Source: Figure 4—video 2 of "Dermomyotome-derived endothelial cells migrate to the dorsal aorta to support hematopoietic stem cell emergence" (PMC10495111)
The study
The authors ask where the endothelial (vessel-lining) cells of the zebrafish embryo come from, using transgenic reporters, live confocal imaging and lineage tracing.

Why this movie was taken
It is part of the basic description of early endothelial cells in the trunk; no mutation or treatment is stated for this embryo. It is a live Tg(etv2.1:eGFP); Tg(phldb1:Gal4-mCherry) embryo imaged between the 12- and 16-somite stages, described as a lateral view. Green is etv2:eGFP, an early marker of endothelial fate. Magenta is phldb1:mCherry, which shows the somites. Single panel. Labels in the first frame: S, somites; arrowheads "LPM", lateral plate mesoderm cells; arrows "SDECs", the authors' name for a second group of green cells. The printed clock runs from 0:00:00 to about 1:30:05 (h:min:s); the frame interval is not stated, and many file frames are repeats. Scale bar 20 µm.

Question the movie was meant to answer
Where are the etv2:eGFP cells relative to the somites, and how do their position, shape and brightness change over time?

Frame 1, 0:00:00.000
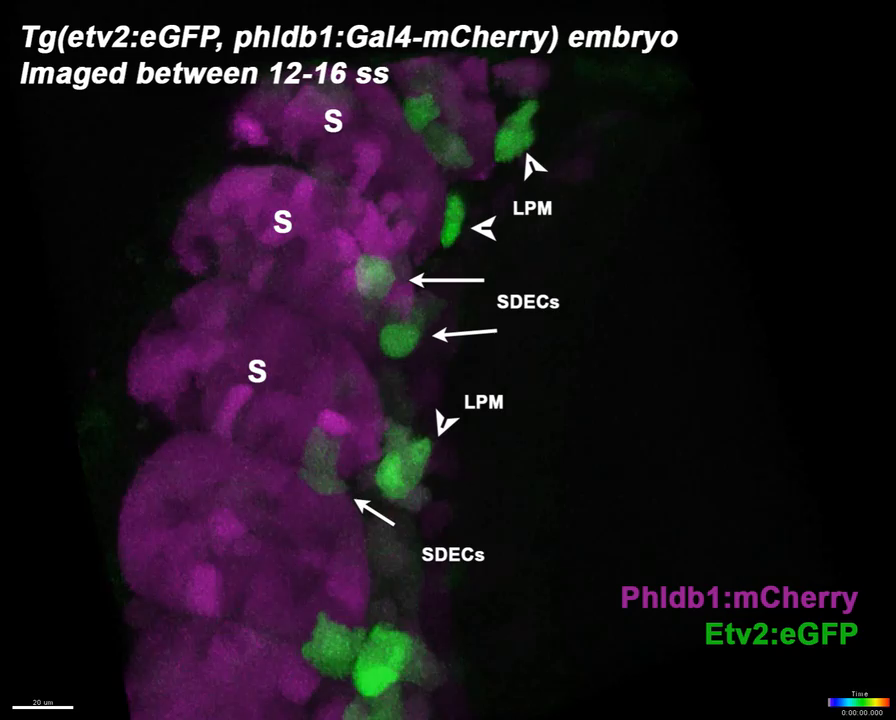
Endothelial precursors are being specified here beside and apparently within the forming trunk muscle segments. Etv2, an ETS-family transcription factor, starts the endothelial programme, so etv2:eGFP marks cells entering that fate. From other zebrafish work, trunk angioblasts arise in the lateral plate mesoderm (LPM) flanking the somites, then migrate to the midline and assemble the first axial vessels. In birds and mammals, somites also contribute endothelium, and a somitic contribution has been proposed in fish. The movie asks whether some etv2 cells begin among phldb1:mCherry somite cells, and how they then move and change.

At the start, the somites form a row of rounded blocks with uneven mCherry, probably because Gal4-driven expression varies between cells. The few etv2 cells are mostly separate, so no vessel cord has formed. The labelled LPM cells lie along or just outside the somite margin, bright and often elongated. Of the labelled SDECs, two overlap the somites: one rounded with mixed signal, the other dim and blocky. A third, brighter and rounded, sits at the edge. The dim eGFP could mean that etv2 switched on recently, but weak expression or depth would look similar. Mixed signal fits a somitic cell turning endothelial, though cells stacked in depth could also produce it; tracking will help separate these.

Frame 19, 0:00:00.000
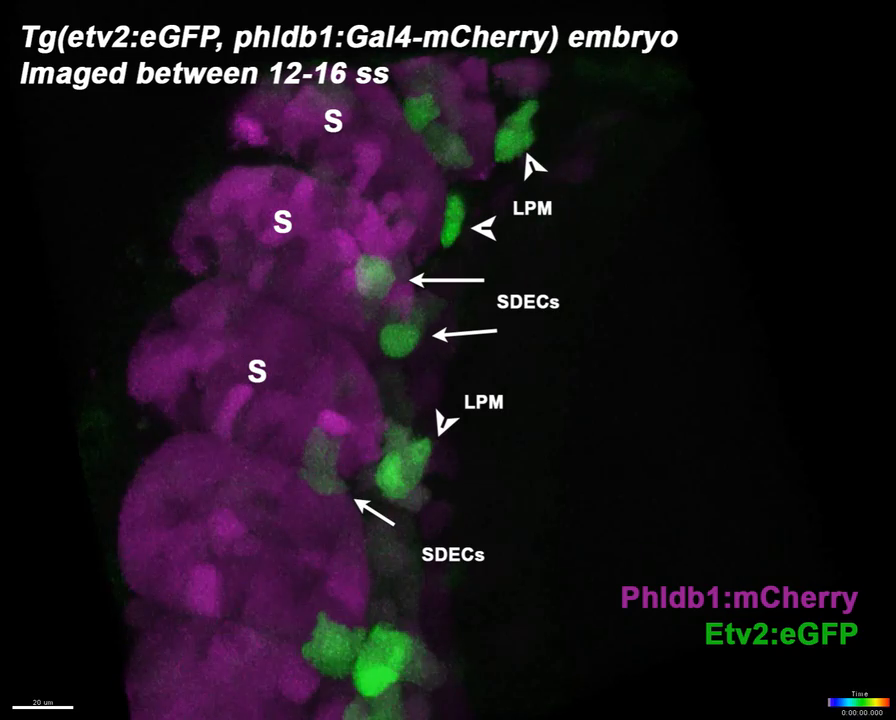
The clock again reads zero, so every etv2:eGFP cell and phldb1:mCherry somite is back where it began. Between the two zero readings, the movie alternates with one real later time point, 2 min 44 s on. The flicker is therefore not cells pulsing or eGFP switching off and on, but the difference between the two states is real and happens once.

In that step the slender LPM cell beside the second somite collapses from a continuous bright spindle to a few specks, while the edge SDEC becomes slightly rounder. The change is too fast for eGFP turnover; the cell may have fragmented, or most of it may have left the imaged depth.

The origin of the SDECs remains open. Only more elapsed time can show whether the dim cell overlapping the somite gains eGFP, or whether the mixed-signal cell leaves its mCherry-positive neighbours.

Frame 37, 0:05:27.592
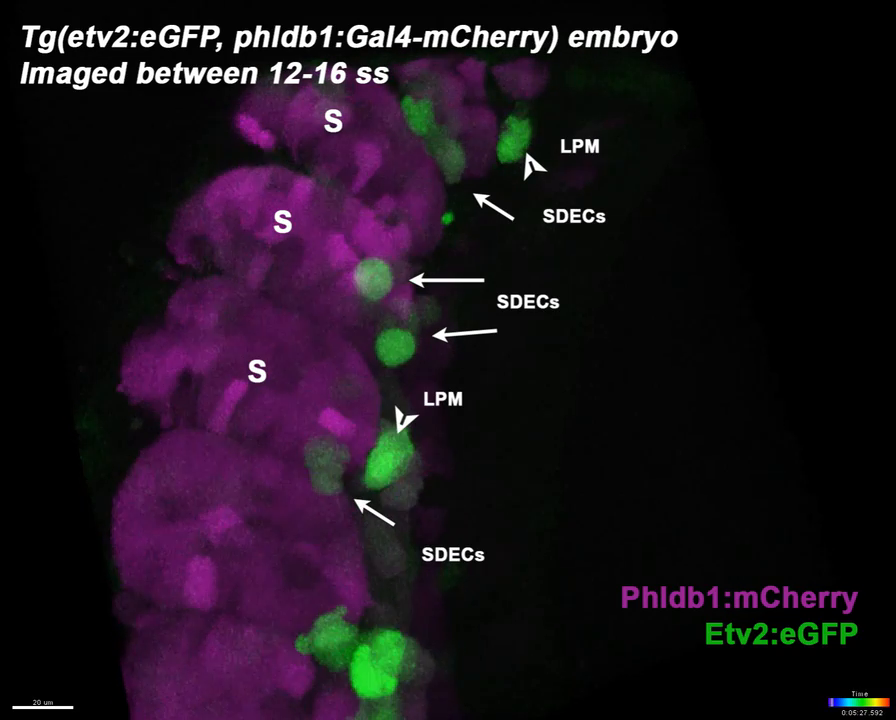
The etv2 cells are remodelling their shape within minutes, well before any vessel cord forms. The LPM cell beside the third labelled somite pulls in its angular corners, becomes a compact oval and shifts about 4 µm along and toward the somite, well beyond the tissue drift of about 1 µm or less. This probably reflects actomyosin-driven protrusion and retraction in a motile precursor. The two SDECs near the second somite also become rounder; rounding before division is possible, but neither divides here.

The specks left from the slender LPM cell reduce to a single bright dot at the somite margin by 5:27. A dot that stays bright could be a fragment of a dying cell, or the last visible part of one that slipped out of the imaged depth. The second is plausible because LPM cells migrate toward the midline along the ventral surfaces of somites (PMC8044719), but neither is shown.

The dim SDEC in the somite is no clearly brighter, and the mixed-signal cell stays against its mCherry neighbours. A newly labelled dim SDEC extends slightly along the uppermost labelled somite's edge. None of this yet settles their origin.

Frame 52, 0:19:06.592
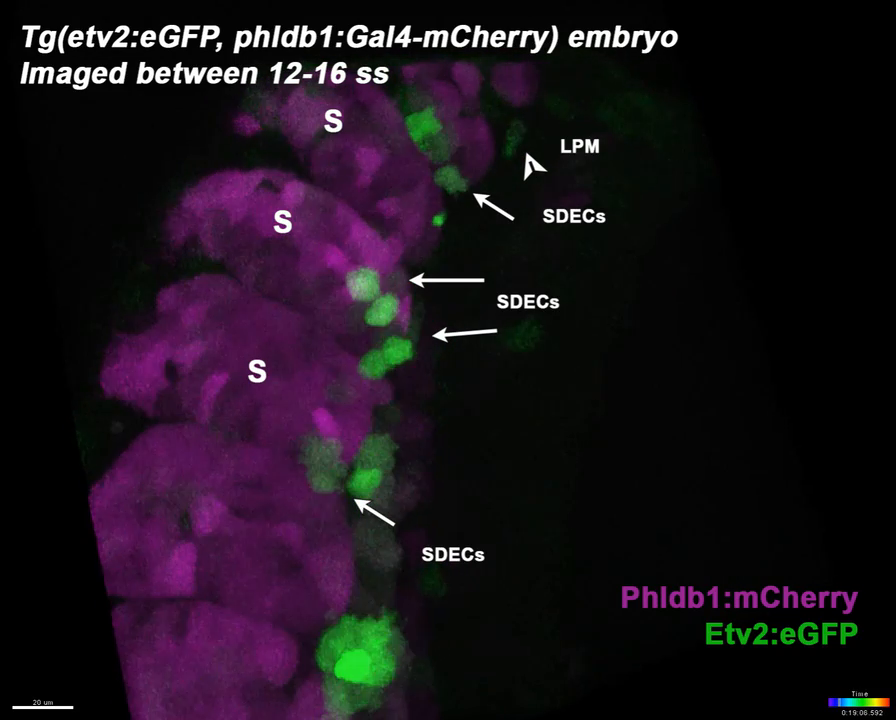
The SDECs are proliferating: the rounding seen earlier was mitotic. The SDEC between the second and third somites splits first, by about 8 min, and the mixed-signal SDEC follows within one imaging step, by about 11 min. Each leaves two smaller daughters, still adjacent at 19 min, so early etv2 expression does not require these cells to leave the cell cycle. The mixed-signal cell's upper daughter stays paler, while its sister looks more eGFP-dominated. Cytoplasmic mCherry should pass to both, so this difference may partly reflect overlap with somite cells at another depth.

Beside the uppermost somite, the labelled dim SDEC pulls away from its brighter, unlabelled etv2 neighbour and moves along the somite edge. The LPM cell further out shrinks steadily to specks, then a faint remnant, either leaving the imaged depth or fragmenting. Beside the third somite, the bright LPM cell compacts, exposing dimmer etv2 cells. The most posterior bright cells draw into a tight cluster, perhaps an early step toward cord assembly. The dim SDEC inside the somite changes outline and is now about a fifth brighter in eGFP than at the start, consistent with rising reporter level or shallower position; its origin remains unresolved.

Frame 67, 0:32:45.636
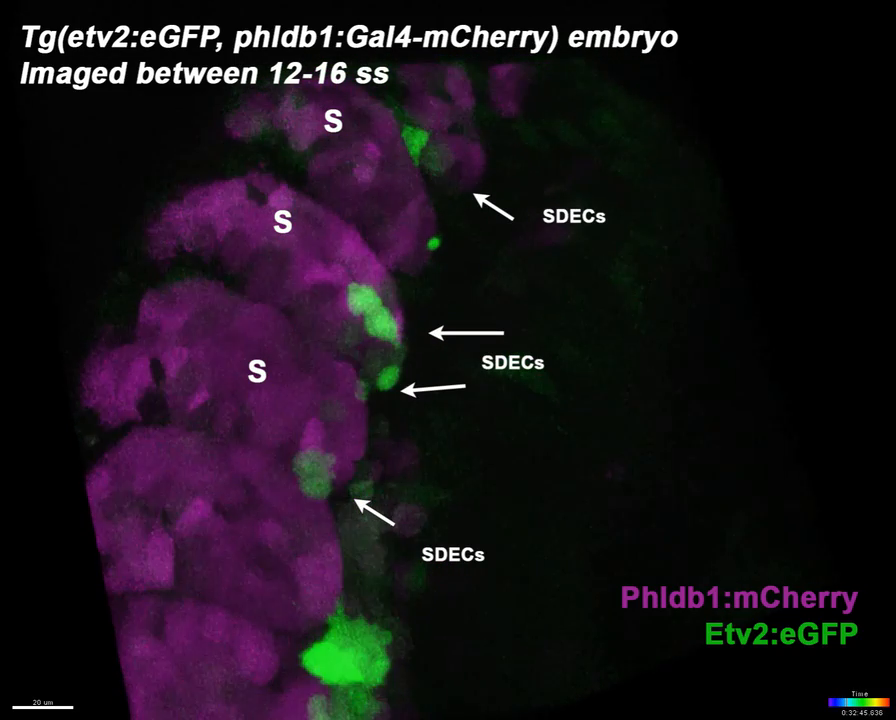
The two SDEC daughter pairs now behave differently. The mixed-signal cell's daughters stay together and lengthen into a continuous file along the second somite's margin, still against mCherry cells. The other pair separates by about 30 min: one sister remains bright at the edge, while the one nearer the third somite turns paler where it overlaps that somite's margin, shrinks to a dim spot and is nearly gone by 32:45. That is what a cell sliding beneath the somite would look like.

Other marginal etv2 cells also fade from view. The labelled dim SDEC beside the uppermost somite curls, breaks into specks and is gone, while its bright neighbour remains; beside the third somite the bright LPM cell disappears before its dimmer neighbour shrinks. Such repeated, gradual losses may mean that cells are moving out of the imaged depth, perhaps toward the midline. Fragmentation, or drift of the embryo, remains possible.

The dim somitic SDEC stretches into two lobes, then compacts without leaving its somite, its eGFP still rising. Posteriorly, the bright cluster extends pointed protrusions, suggesting active motility, but no cord has formed.

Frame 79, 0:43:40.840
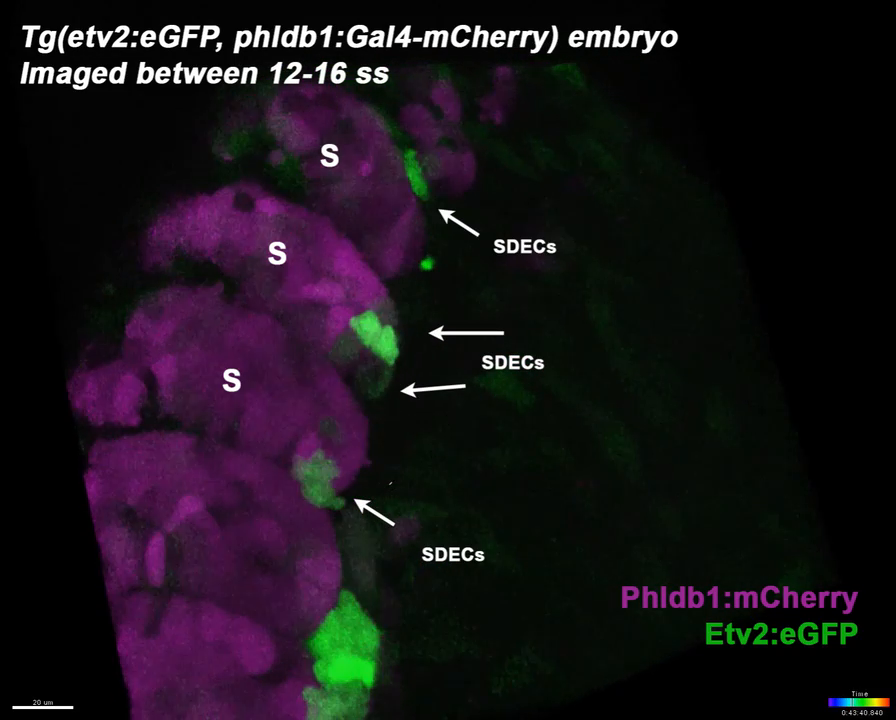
The etv2 cells are shifting from rounded clusters toward elongated, margin-hugging shapes, as expected of motile precursors probing their surroundings. The mixed-signal cell's daughters send a curved process outward past the second somite's edge by about 35 min, withdraw it by about 41 min and shorten into a compact, angular pair. Probably this was exploratory protrusion rather than committed migration.

The bright sister from the other division shrinks to a speck by about 38 min and is gone by 41, leaving only a dim neighbour. Departure in depth or cell loss remain possible; eGFP shut-off alone would be slower.

Beside the uppermost somite, a bright etv2 cell stretches into a spindle against the somite edge. This is the neighbour of the labelled SDEC that broke up, not that SDEC itself. The dim somitic SDEC extends a small foot toward the somite boundary, possibly the start of an exit, and its eGFP is by now about half again its starting level, so etv2 reporter probably accumulates while the cell is still among somite cells. Posteriorly, the cluster narrows and lengthens along the somites, losing its spikes. This could precede cord alignment, but no continuous cord exists.

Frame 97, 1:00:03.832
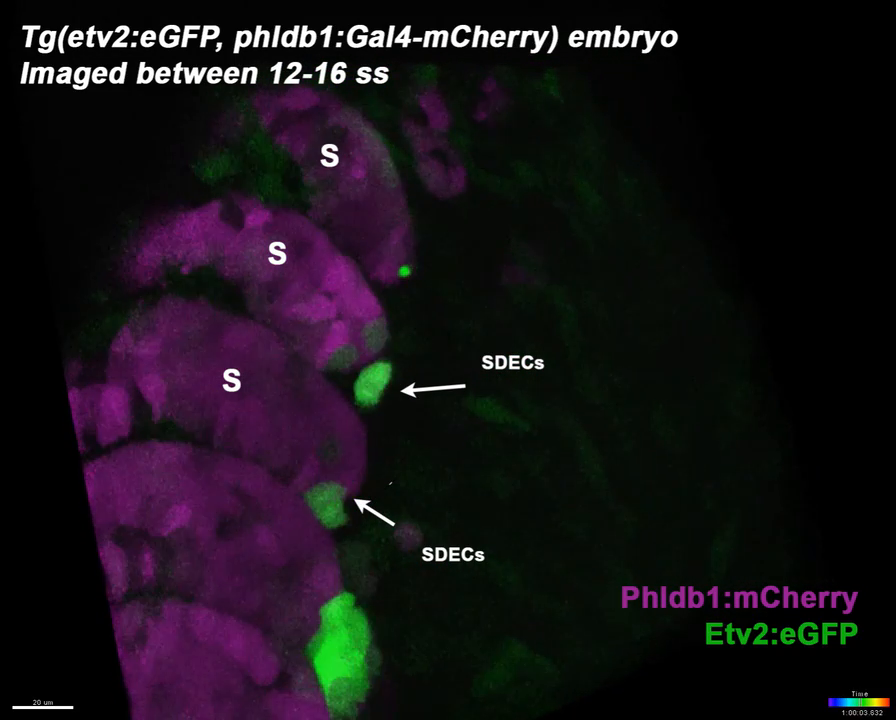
The mixed-signal cell's daughters now leave the second somite, the behaviour expected if somitic cells turning endothelial separate from their neighbours. They swing from lying along its margin to lying across it by about 49 min, put out irregular lobes, then round into one smooth oval in the cleft beside the third somite. They move roughly 14 µm beyond the tissue's drift, so the earlier protrusion now looks like a prelude to migration. Loosened adhesion plus actomyosin-driven crawling is probable. Clear of the somite, the oval still carries some mCherry, more for its eGFP than the posterior cluster does. This favours somitic origin, but weak mCherry signal over some LPM cells at the start means it is not proof. Two dim eGFP cells stay in the somite tip, so its etv2-positive cells don't all leave together.

The dim somitic SDEC withdraws its foot, extends a thin process along the somite edge at about 57 min, and moves about 5 µm outward along the cleft beyond tissue drift: it has begun to shift. The bright spindle beside the uppermost somite thins, fragments and is gone by about 54 min, through death or departure in depth. The posterior cluster loses its renewed spikes and smooths into a spindle, still without forming a cord.

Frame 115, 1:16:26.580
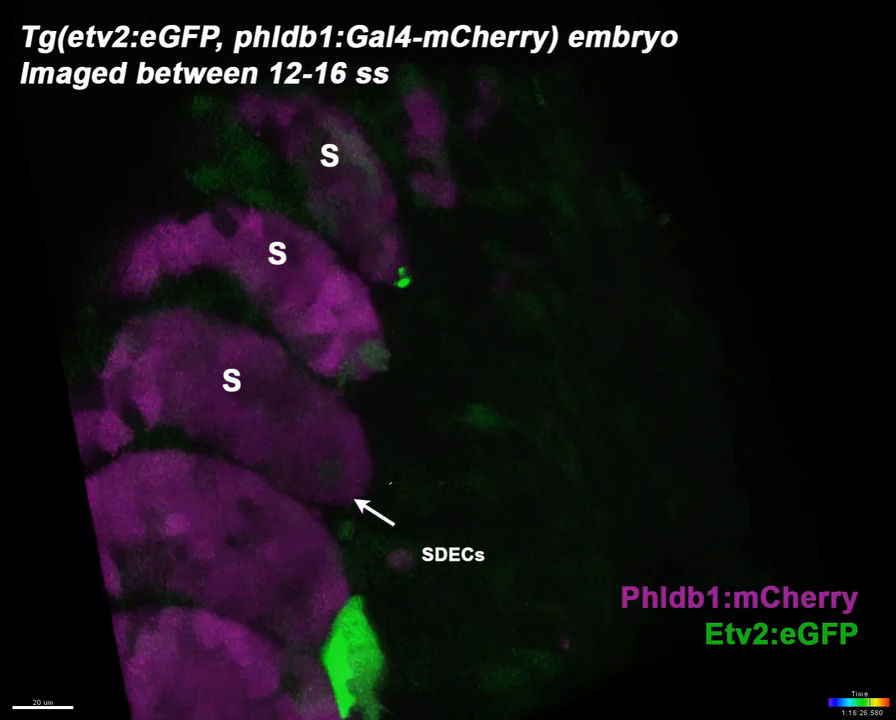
The initially dim somitic SDEC is now also separating from the somites, along the cleft between the third and fourth. It lengthens, becomes triangular, then rounds and slips outward by about 1:08, moving some 5 µm beyond tissue drift; it still carries a little mCherry as it clears the somites. It then loses area and is only a speck by 1:16. The migrated daughter pair goes first: its smooth oval becomes lobed and spiky, travels about 10 µm along the third somite's edge in 8 min and vanishes between about 1:11 and 1:14. Protrusions and displacement before each loss suggest active crawling out of the imaged depth, perhaps toward the midline as angioblasts do in other zebrafish work. The somites' mCherry profile shrinks by about 15% over the same interval with little lateral drift, so changing somite shape or imaging depth may also contribute, and death remains possible.

One dim etv2 cell at the second somite's tip fades from view; its partner remains, protruding slightly. The bright dot at the uppermost somite's tip, left where the slender LPM cell disappeared early on, lengthens, then divides into specks, as a persisting cell fragment or the tip of a deeper cell might. Posteriorly, the cluster sends out and retracts spikes, then tapers into a pointed spindle along the somite edge, still not a cord.

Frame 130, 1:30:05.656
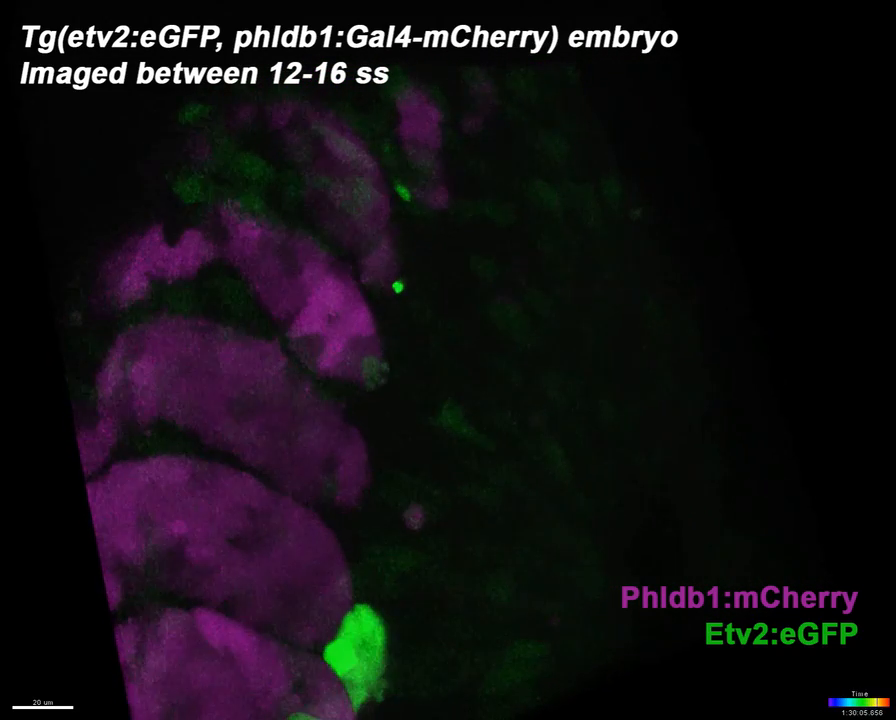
The etv2 cells remain motile, but no vessel cord forms in view. The posterior bright cluster gives up its spindle, spikes briefly, then shortens into a compact lobed mass, with a corner in the cleft between the fourth and fifth somites, consistent with probing rather than steady crawling. Another eGFP patch appears below it, at the edge of the field.

Just outside the uppermost somite, a small etv2 profile appears by about 1:25, nearly doubles in area by 1:27, then shrinks again. That is too quick for eGFP production and loss, so the cell probably passes through the imaged depth, supporting depth movement for some earlier losses. The specks at that somite's tip draw back into one dot and do not advance, so they are probably a remnant of the slender LPM cell lost at the start.

At the second somite's tip, the remaining dim etv2 cell stays attached, its edge lobed. The faint patch inside the third somite also stays without gaining eGFP. A small mCherry-positive cell or fragment outside the somites moves steadily anteriorly, about 14 µm, but shows no clear eGFP. Somitic origin is therefore supported by the two SDEC lineages that left with some mCherry, not proven.

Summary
Etv2 switches on the endothelial programme, so etv2:eGFP marks cells entering vessel fate beside and apparently within the mCherry-positive somites. At the start these cells are mostly separate: bright LPM cells along the somite margin, and SDECs that are dim, mixed-signal or at the edge. At about 8 and 11 min two SDECs divide. Most bright anterior LPM cells are lost from view by about 32 min. The mixed-signal cell's daughters lengthen along the second somite, extend and withdraw a process (35–41 min), then move about 14 µm and round up in the cleft beyond it by 1:00, and vanish by 1:14. The initially dim SDEC at the third–fourth somite boundary starts shifting along the cleft before 1:00, rounds and slips outward by about 1:08, and is nearly gone by 1:16. The posterior cluster alternates between spikes, spindle and compact mass. Meanwhile the somites become narrower and more angled, with clearer clefts. No vessel cord forms in view; midline migration, known from other work, is a probable destination. Losing anterior cells first fits the anterior-to-posterior wave of angioblast migration, which depends on somite shape change (PMC8863375).

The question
The movie answers this partly. At 0:00 and 0:05, etv2 cells lie both along the somite margin and overlapping somites. By 1:00, both followed SDEC lineages occupy clefts or edges; by 1:30 few etv2 cells remain. Shapes change from compact or blocky to rounded, divided, elongated or lobed. The dim SDEC's eGFP rises by about 60% in the first hour while its overlying mCherry signal falls by more than a third; the mixed-signal lineage brightens by roughly 40% by 44 min and becomes more eGFP-dominated. Increasing expression is likely, but reduced somite overlap or changed depth could contribute. Position change is clear. Both lineages still show some mCherry once clear of the somites, as somite-born cells would, but some LPM cells also show mCherry signal early. Somitic origin is supported, not proven, because overlying LPM cells cannot be excluded.

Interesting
1. Two SDECs divide within minutes of each other, before leaving. Division might be coupled to delamination, but the dim SDEC leaves without a visible division, so coincidence is quite possible. Confidence is high for the divisions and low for a link. Track more cells with a nuclear marker, and block mitosis briefly.

2. Many etv2 cells shrink or break into specks before vanishing. They could be dying or moving deeper; in the study's companion movie, described as LPM cells migrating under the somites, much of the etv2 signal also leaves view, without a death marker in either movie. The slender LPM cell leaves a dot that persists to the end, which looks more like a fragment. The mCherry profile also falls by about a third, partly because tissue drifts out of the field, so a gradual depth change is plausible. Confidence in any single cause is low. Test with deeper stacks, photoconversion of single cells and a live caspase reporter.

3. At the second somite's tip, dim etv2 cells stay behind when the brighter pair leaves; one still remains at 1:30. Exit might require a threshold of etv2 activity, or these cells may simply be later or become muscle: in etv2 gene-trap embryos, occasional etv2 reporter cells fail to migrate and form somitic muscle (PMC7271194). Confidence is moderate for the difference and low for its cause. Test with single-cell lineage tracing and mosaic etv2 overexpression or loss.

